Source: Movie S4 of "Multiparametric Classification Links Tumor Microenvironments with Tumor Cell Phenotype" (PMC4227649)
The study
The authors grow tumors from the human breast cancer line MDA-MB-231 in the mammary fat pads of SCID mice, film them in the living, anaesthetised animal by multiphoton microscopy, and ask how the tumor surroundings relate to how the tumor cells move.

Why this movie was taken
To follow one protein inside tumor cells in the living tumor. The cells express cortactin-GFP (green); cortactin is an actin regulatory protein. In the matching figure, red marks blood vessels, labelled by injected Texas Red dextran (70 kDa, which also labels macrophages). The white signal in panel b is not explained in the caption; it may be collagen fibers (second harmonic signal), but this is unsure. Two panels, a (left, green only) and b (right, green, red and white), are separate examples chosen to compare motile tumor cells. No drug treatment is mentioned. Each is a 30 min time lapse; the methods give 3 min between time points for time series. No clock or scale bar is visible.

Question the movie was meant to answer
How is cortactin distributed within tumor cells in the living tumor over time, and is it the same in the two examples?

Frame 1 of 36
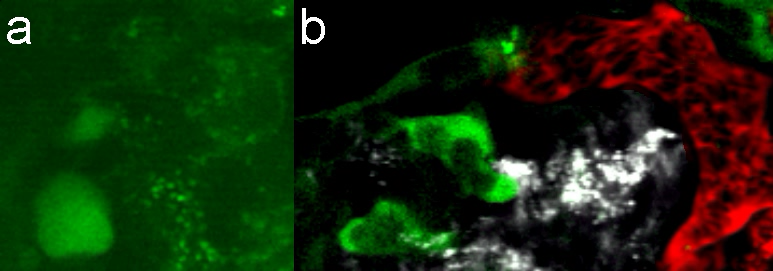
These are human breast cancer cells in a living mouse mammary tumor, each carrying cortactin-GFP. Cortactin binds actin filaments and the Arp2/3 complex and stabilises branched actin. In other work it is diffuse in the cytoplasm until actin assembles locally, then concentrates in lamellipodia, which pull cells forward, or in invadopodia, puncta that degrade matrix. Its distribution therefore hints at which kind of protrusion a cell is building, and the movie asks whether that differs between two examples.

In a, one rounded cell holds cortactin smoothly, with no enriched edge, and a fainter cell lies beside it. Small puncta cluster in dimmer surroundings nearby; they could be cortactin-rich invadopodia, but autofluorescent vesicles could look the same.

In b, irregularly shaped cells hold cortactin around darker interiors, probably nuclei that exclude it. One holds a bright, cortactin-rich lobe against the white material. That material is patchy rather than fibrous, and at the vessel's edge one piece continues without a break into the dextran signal, so it is more likely dextran-loaded macrophages shown in white than collagen. The lobe may then be touching a macrophage. A long, thin process reaches toward the vessel and ends near a compact bright spot.

The vessel is perfused: dextran fills its lumen, and the dark gaps are probably blood cells excluding it. No dextran haze spreads beside the wall, so no gross leak is visible, although dextran inside macrophages would mean that some has left the blood. Movement cannot yet be judged.

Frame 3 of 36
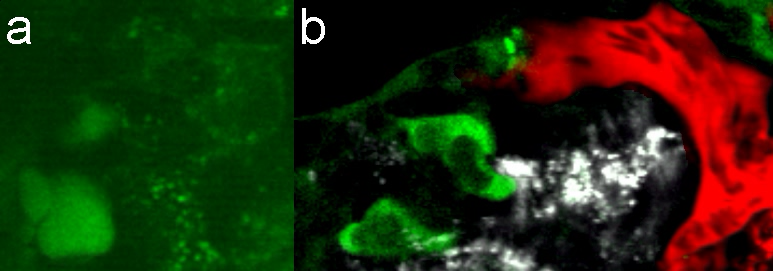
In a, the rounded tumor cell either pushes out a broad lobe or is joined by a neighbour. The lobe is absent in frames 1 and 2 and abuts the cell's flank by frame 3. Cortactin-GFP fills it evenly, slightly dimmer than the cell body, with no bright rim, so nothing suggests a cortactin-rich lamellipodium. A blunt, pressure-driven protrusion could look like this, but the dark seam between the two fits a separate cell crawling in or entering the focal plane. The puncta nearby stay clustered.

In b, the cells barely move and keep cortactin around their dark interiors; the lobe beside the white material changes only slightly.

Blood flow changes most: the crowded dark gaps rearrange, then become sparse as dextran fills the lumen. This supports their being blood cells, and suggests plasma-rich blood is now passing, as happens in irregularly perfused tumor vessels. The sharp inner wall still shows no obvious leak.

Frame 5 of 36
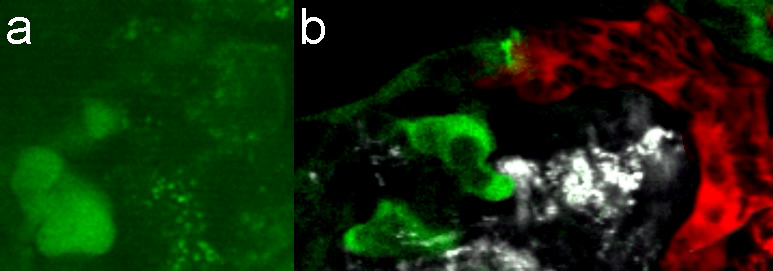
In a, the second body slides along the rounded tumor cell's flank. It gains most ground by frame 4, ending in a smooth, round head, and little more by frame 5, when it broadens slightly. A shallow dark seam still divides the two. The rounded cell keeps its width and does not dim, while the group's total cortactin-GFP rises by more than a third from frame 3 to frame 5. The newcomer therefore adds material rather than drawing it from its neighbour, which favours a closely apposed second cell over one cell pushing out a blunt lobe, though a lobe fed from outside the focal plane remains possible. Cortactin-GFP fills head and neck evenly with no bright leading rim. A cell led by a blunt, pressure-driven front would give this pattern, but pressure and actin are not measured here.

In b, the tumor cells stay almost in place. Cortactin remains concentrated in the lobe beside the white material and in the compact structure at the vessel end, which has lengthened into a short bar by frame 5, so these local accumulations persist.

The plasma-rich blood was transient: dextran fills the lumen at frame 4, then crowded dark gaps return by frame 5. Cell content is fluctuating, and the resolved gap shapes suggest slow flow.

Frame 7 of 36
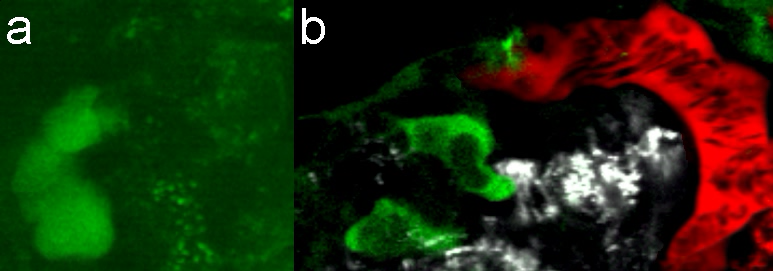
In a, the newcomer probably moves its body forward until it overlaps the small, faint cell. In frame 6 its round head only broadens, while the small cell brightens on its near side. By frame 7 a brighter mass lies between their old positions, about half a rounded-cell diameter beyond the head, with a dimmer segment behind it. The mass is brightest where the two outlines meet, as expected if overlapping cells add their signals, though the small cell rising into focus could contribute. Two projections now lead it: a ragged one beside the small cell that was already there in frame 6, and a new blunt one that may be the newcomer's own front. Cortactin-GFP forms no bright rim on either. The rounded cell stays put.

In b, the cells hold position and keep cortactin in the lobe beside the white material. The compact cortactin focus at the vessel dims sharply in frame 6 and partly recovers in frame 7, while the cells dim little by frame 6. Its actin may be turning over, or it may be shifting slightly in depth.

The vessel fills with plasma again, and the blood-cell gaps become sparse, slanted streaks. Moving cells are distorted by scanning, so flow has probably sped up; the slow flow inferred earlier was at most temporary.

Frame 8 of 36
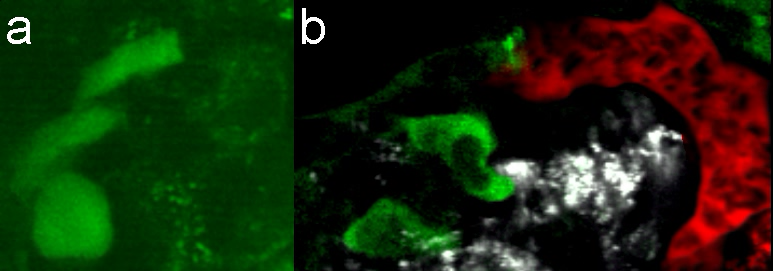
The tumor cells in a now look like a file of migrating cells. The chain has resolved into three bodies: the rounded cell, still in place; an elongated cell beside it; and a second elongated cell ahead, separated by a dark gap, although a thin bridge outside the focal plane could still link them. Both elongated cells align along a similar path. The front has advanced slightly more than a rounded-cell diameter in one interval if the blunt projection of frame 7 belonged to the leader. The follower's brighter front lies almost exactly where the small, faint cell has been all along, so the follower may be that cell, now brighter and more fully in focus, rather than one that moved in. Streaming of cells along a common path has been described in other mammary tumors; a shared track or attractant could align these, but neither is visible. Cortactin-GFP is nearly even through the leader's front half, including its blunt front, and dimmer toward its rear, with no bright rim or new puncta.

In b, the cells stay put, retaining cortactin in the lobe beside the white material. Blood-cell gaps crowd the vessel again and are mostly rounded rather than streaked, suggesting slower, more cell-rich flow.

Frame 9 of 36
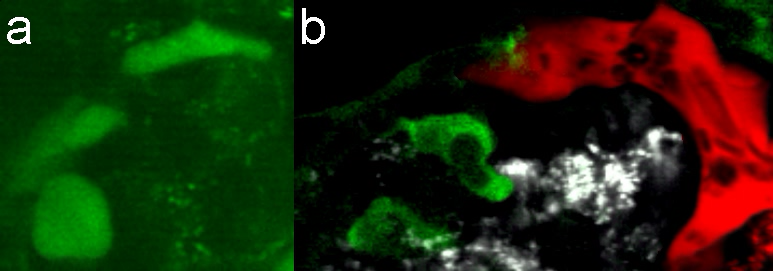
The leading tumor cell in a has completed a whole-cell move. Its front has gone forward by about 1.2 rounded-cell diameters and its rear by about two-thirds of one, so the cell is stretched by roughly a third and has bent onto a new heading. Clear tissue now separates it from the follower with no visible bridge, strengthening the separate-cell reading. The follower's tip has not advanced, so the cells do not move in step. The leader's blunt front has become a tapered tip, probably squeezing along a narrow path or track that is not visible here. Cortactin-GFP is smooth along the cell, brightest in its thick middle and dimmer toward both ends, without a bright rim or new puncta, so fast movement here does not require a visible accumulation at the front.

In b, the cells stay put and keep cortactin in the lobe beside the white material. The compact focus at the vessel is now at its weakest and most diffuse, having faded more than the cells around it. Its cortactin may have dispersed, or it may be leaving focus.

Plasma-rich blood fills the vessel again. Slender gaps are probably red cells seen edge-on, and one larger, rounder gap could be a leukocyte. Dextran reaches further into the vessel's tapered end but keeps a defined edge, suggesting filling rather than leakage.

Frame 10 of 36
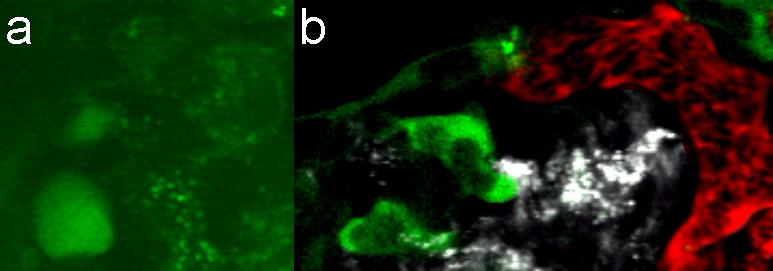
The tumor cells in a have not moved back or died here; the movie has restarted. The leader and the follower's long body are gone at once, leaving the rounded cell with only a small, faint cell beside it, and the vessel in b returns to the same crowded blood-cell gaps as in frame 1. Two separate examples resetting together to identical images means replay, and 36 frames fit four passes of nine.

Setting this start against frame 9 as the end shows the net outcome. In a, a leader appeared and travelled past a stationary rounded neighbour, with no cortactin-GFP accumulation at its front. The follower's bright front ended where the small cell lies now, so that cell may have come into focus and revealed its long body rather than arrived. In b, the cells stayed almost in place and kept cortactin in the lobe beside the white material. The compact spot by the vessel is bright at the start and more diffuse at the end, perhaps because its cortactin dispersed or it left focus.

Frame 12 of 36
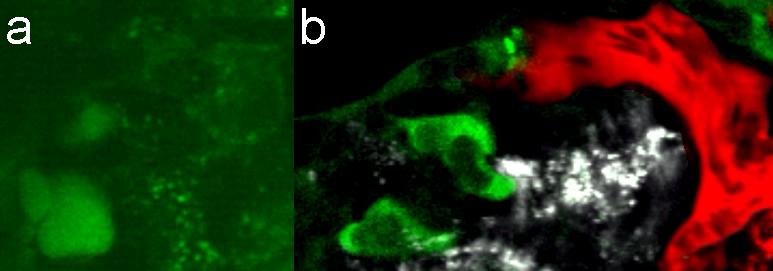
The movie is indeed replaying. The sequence of frames 1 to 3 recurs, with a second body again appearing against the rounded tumor cell's flank and plasma again replacing crowded blood cells, so this is no new biology.

Knowing the outcome, I read the body in a as a separate migrating cell arriving, not a lobe of its neighbour. A dark seam divides them, and the rounded cell keeps its outline rather than giving up volume. Nothing approaches beside it at frame 11, so the newcomer probably climbed in from another depth within one interval, though fast in-plane crawling is possible. Its cortactin-GFP is already even, without a bright rim.

In b, the tumor cells hold position, with cortactin around their dark interiors and in the lobe beside the white material. In the vessel, the few remaining gaps include long bands running along the lumen, which could be red cells lined up in the flow or smeared by movement during scanning.

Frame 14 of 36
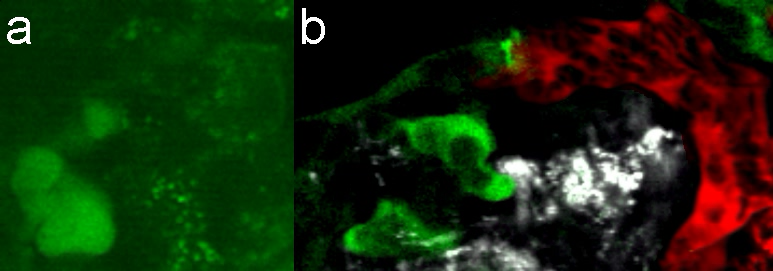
The replay repeats frames 4 and 5. In a, the newcomer slides along the rounded tumor cell's flank, gaining most ground by frame 13 and little more by 14, when its front rounds up and a crease deepens behind it. That crease fits a cell squeezing past its neighbour, though it could also be a border between two moving cells. The small cell ahead now shows a faint tail toward the newcomer. It points along the line where the follower's dim rear lay in the first pass, so it may be the body of that cell coming up from below focus.

Cortactin-GFP stays even in a, with no dark nuclei as in b. Out-of-focus signal may add to that evenness, so a fine cortactin rim could be missed.

In b, cortactin stays in the lobe and beside the vessel, where the focus is drawn out into a short bar by frame 14. Dextran extends into the vessel's tapered end during the plasma-rich phase, then recedes as blood cells crowd in, which favours reversible filling over leakage.

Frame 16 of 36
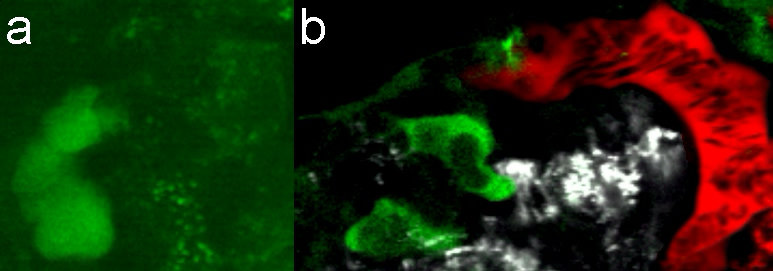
The leading tumor cell in a is probably passing over or beside the small cell here, in the replay of frames 6 and 7. It pauses, then surges: its rounded front first only broadens toward the small cell, then a bright mass appears nearly a head's width further on and leaves a dimmer segment behind. That fits a cell body moving out of the file, its signal adding to the small cell's where they overlap, though the small cell rising into focus could contribute. Of the two projections in frame 16, the ragged fringe already lay beside the small cell before the front arrived, so it probably is not the leader's. The blunt one is new and points along the path the leader took next in the first pass, so it is more likely the leader's front. Cortactin-GFP shows no bright rim on it even during the surge.

In b, the cells stay put, with cortactin still in the lobe and around the dark interiors, while the focus at the vessel dims and partly recovers. Plasma again dilutes the blood cells. Their gaps share a similar slant on both sides of the vessel's bend, even lying across the lumen, which favours scan distortion of fast-moving cells over cells lined up with flow.

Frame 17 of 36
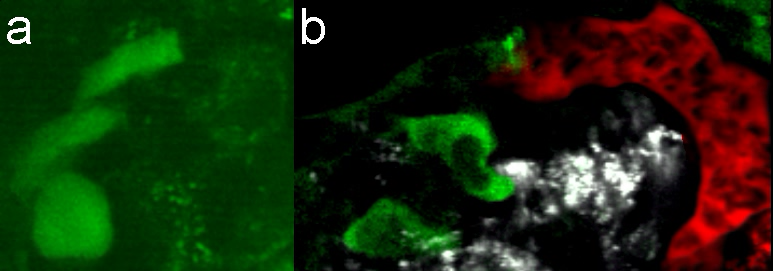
The leading tumor cell in a breaks out of the file in this replay of frame 8, lengthening and narrowing as its front advances by slightly more than a rounded-cell diameter. It has no long trailing tail, so its rear is probably contracting and releasing within the same interval. If the usual 3 min spacing applies and the rounded cell is 15-20 µm wide, the front moves at roughly 6-8 µm per minute. That would be a burst well above the average of about 1 µm per minute reported for fast cells in tumors of this same line (PMC8674234), so the front may also have arrived partly from another depth, or the spacing may be longer. Cortactin-GFP stays nearly even through the front half, without a visible rim.

The follower's tip lies where the ragged fringe and small cell lay in frame 16, so that fringe probably belonged to the follower, and the follower probably includes the small cell. The rounded neighbour stays put with its outline intact.

In b, the cells hold position with cortactin still in the lobe. Blood cells crowd the vessel again as rounded gaps, consistent with slower, cell-rich flow.

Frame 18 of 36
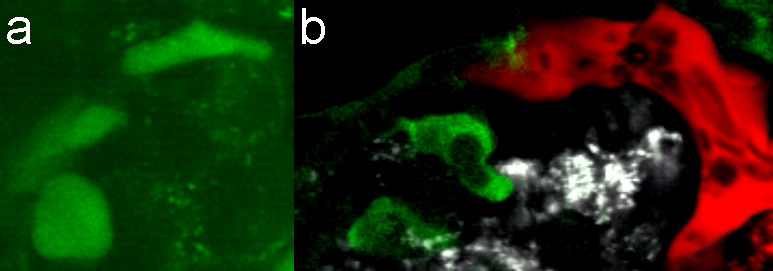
The leading tumor cell in a is pulling away from the file at the end of this second pass, repeating frame 9. Its front advances slightly more than the rounded cell's diameter and its rear roughly two-thirds of that, so protrusion outruns retraction and the cell stretches. It bends around a blunt hump into a tapered front, perhaps following a curved path. Cortactin-GFP peaks at the thick hump and fades smoothly toward rear and tip, as a diffuse protein would where the cell is thicker; small or short-lived accumulations at the front could still escape this sampling.

The follower's tip is stalled, and its front half is brighter than its rear. That front half has not moved from the small cell's place, so it is probably that cell, with a rear lying deeper or a second, overlapping cell behind it.

In b, the cells stay put, with cortactin around dark interiors and in the lobe, while the focus at the vessel has faded to a diffuse patch. Plasma again dilutes the blood cells. One gap has a brighter centre, as a biconcave red cell seen face-on would, and the gaps point in different directions, so here scan distortion is not the main cause of their shapes.

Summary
Cortactin, a stabiliser of branched actin, can reveal where tumor cells build protrusions. One pass is frames 1-9, about 24 min at 3 min spacing, although the caption says 30. The 36 frames are four identical passes.

In a, a rounded tumor cell stays put while another body appears at its flank by about 6 min (frame 3) and slides along it by 12 min (frame 5). At 18 min (frame 7) it seems to overlap a small, faint cell ahead. By 21 min (frame 8) a leader lies beyond, and at 24 min (frame 9) it has pulled clear and stretched; its front advances about 1.2 rounded-cell diameters in that last interval and its centre about three-quarters. The follower's bright front stays where the small cell was, so it may have come into focus rather than migrated. Separate cells fit better than one cell's lobes, because the rounded cell neither shrinks nor dims as the newcomer grows.

In b, tumor cells barely move. They hold cortactin around dark, probable nuclei, in a lobe beside white material, and near the vessel-facing end of a long cell. The white is patchy and continuous with dextran signal at the vessel's edge, so it is probably dextran-loaded macrophages rather than collagen. The vessel alternates between cell-rich and plasma-rich blood without a visible haze of leakage.

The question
Cortactin is distributed differently in the two examples. In a, cortactin-GFP varies smoothly inside the tumor cells, brightest where they are probably thickest, with no visible rim at the front even during rapid migration (frames 7-9, repeated 16-18). In b, it is uneven. One cell keeps a bright lobe throughout. The long cell ends near a compact focus that changes from spot (frame 1) to bar (5/14), dims, partly recovers (6-7) and ends diffuse (9/18). Its peak brightness falls by more than a third, while the lobe and nearby cells fade by about 15-30%. Focus drift or fading therefore explains part of the loss, but perhaps not all.

The movie answers this partly. The contrast is clear, but there is one field of each, thickness and focus affect brightness, and no volume marker is present. The focus in b could be an invadopodium, but matrix degradation is not shown.

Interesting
1. The cortactin focus in b reorganises at the vessel's tapered end, overlapping dextran only weakly, and the neighbouring cell's lobe abuts probable macrophages. Macrophage contact induces invadopodia in this cell line in culture (PMC5129016), so either accumulation could be such a response. I am confident that the focus changes, but unsure what it is. Z-stacks with macrophage and endothelial labels, Tks5 and a matrix-cleavage reporter would test this.

2. Blood in the vessel is cell-rich in some samples (frames 1, 2, 5, 8) and plasma-rich in others (3, 4, 7, 9). In other tumors, red cell flux and oxygen fluctuate together 2-3 times per hour (PMC7793090); here the changes look faster, so oxygen near these cells may fluctuate too. I am fairly sure of the switching, but not of its consequences. Fast line scans with labelled red cells and an oxygen probe would measure both.

3. The leader moves in bursts, probably faster than the roughly 1 µm per minute average reported for fast cells in tumors of this line (PMC8674234), while its neighbours stay still. A hidden track or attractant could guide it, or the rounded cell could be in another state, such as division or poor attachment. Some of the apparent speed could be entry from another depth. Membrane and nuclear labels, faster z-stacks and collagen imaging would show how it moves, and blocking EGF or CSF-1 receptors would test for an attractant.

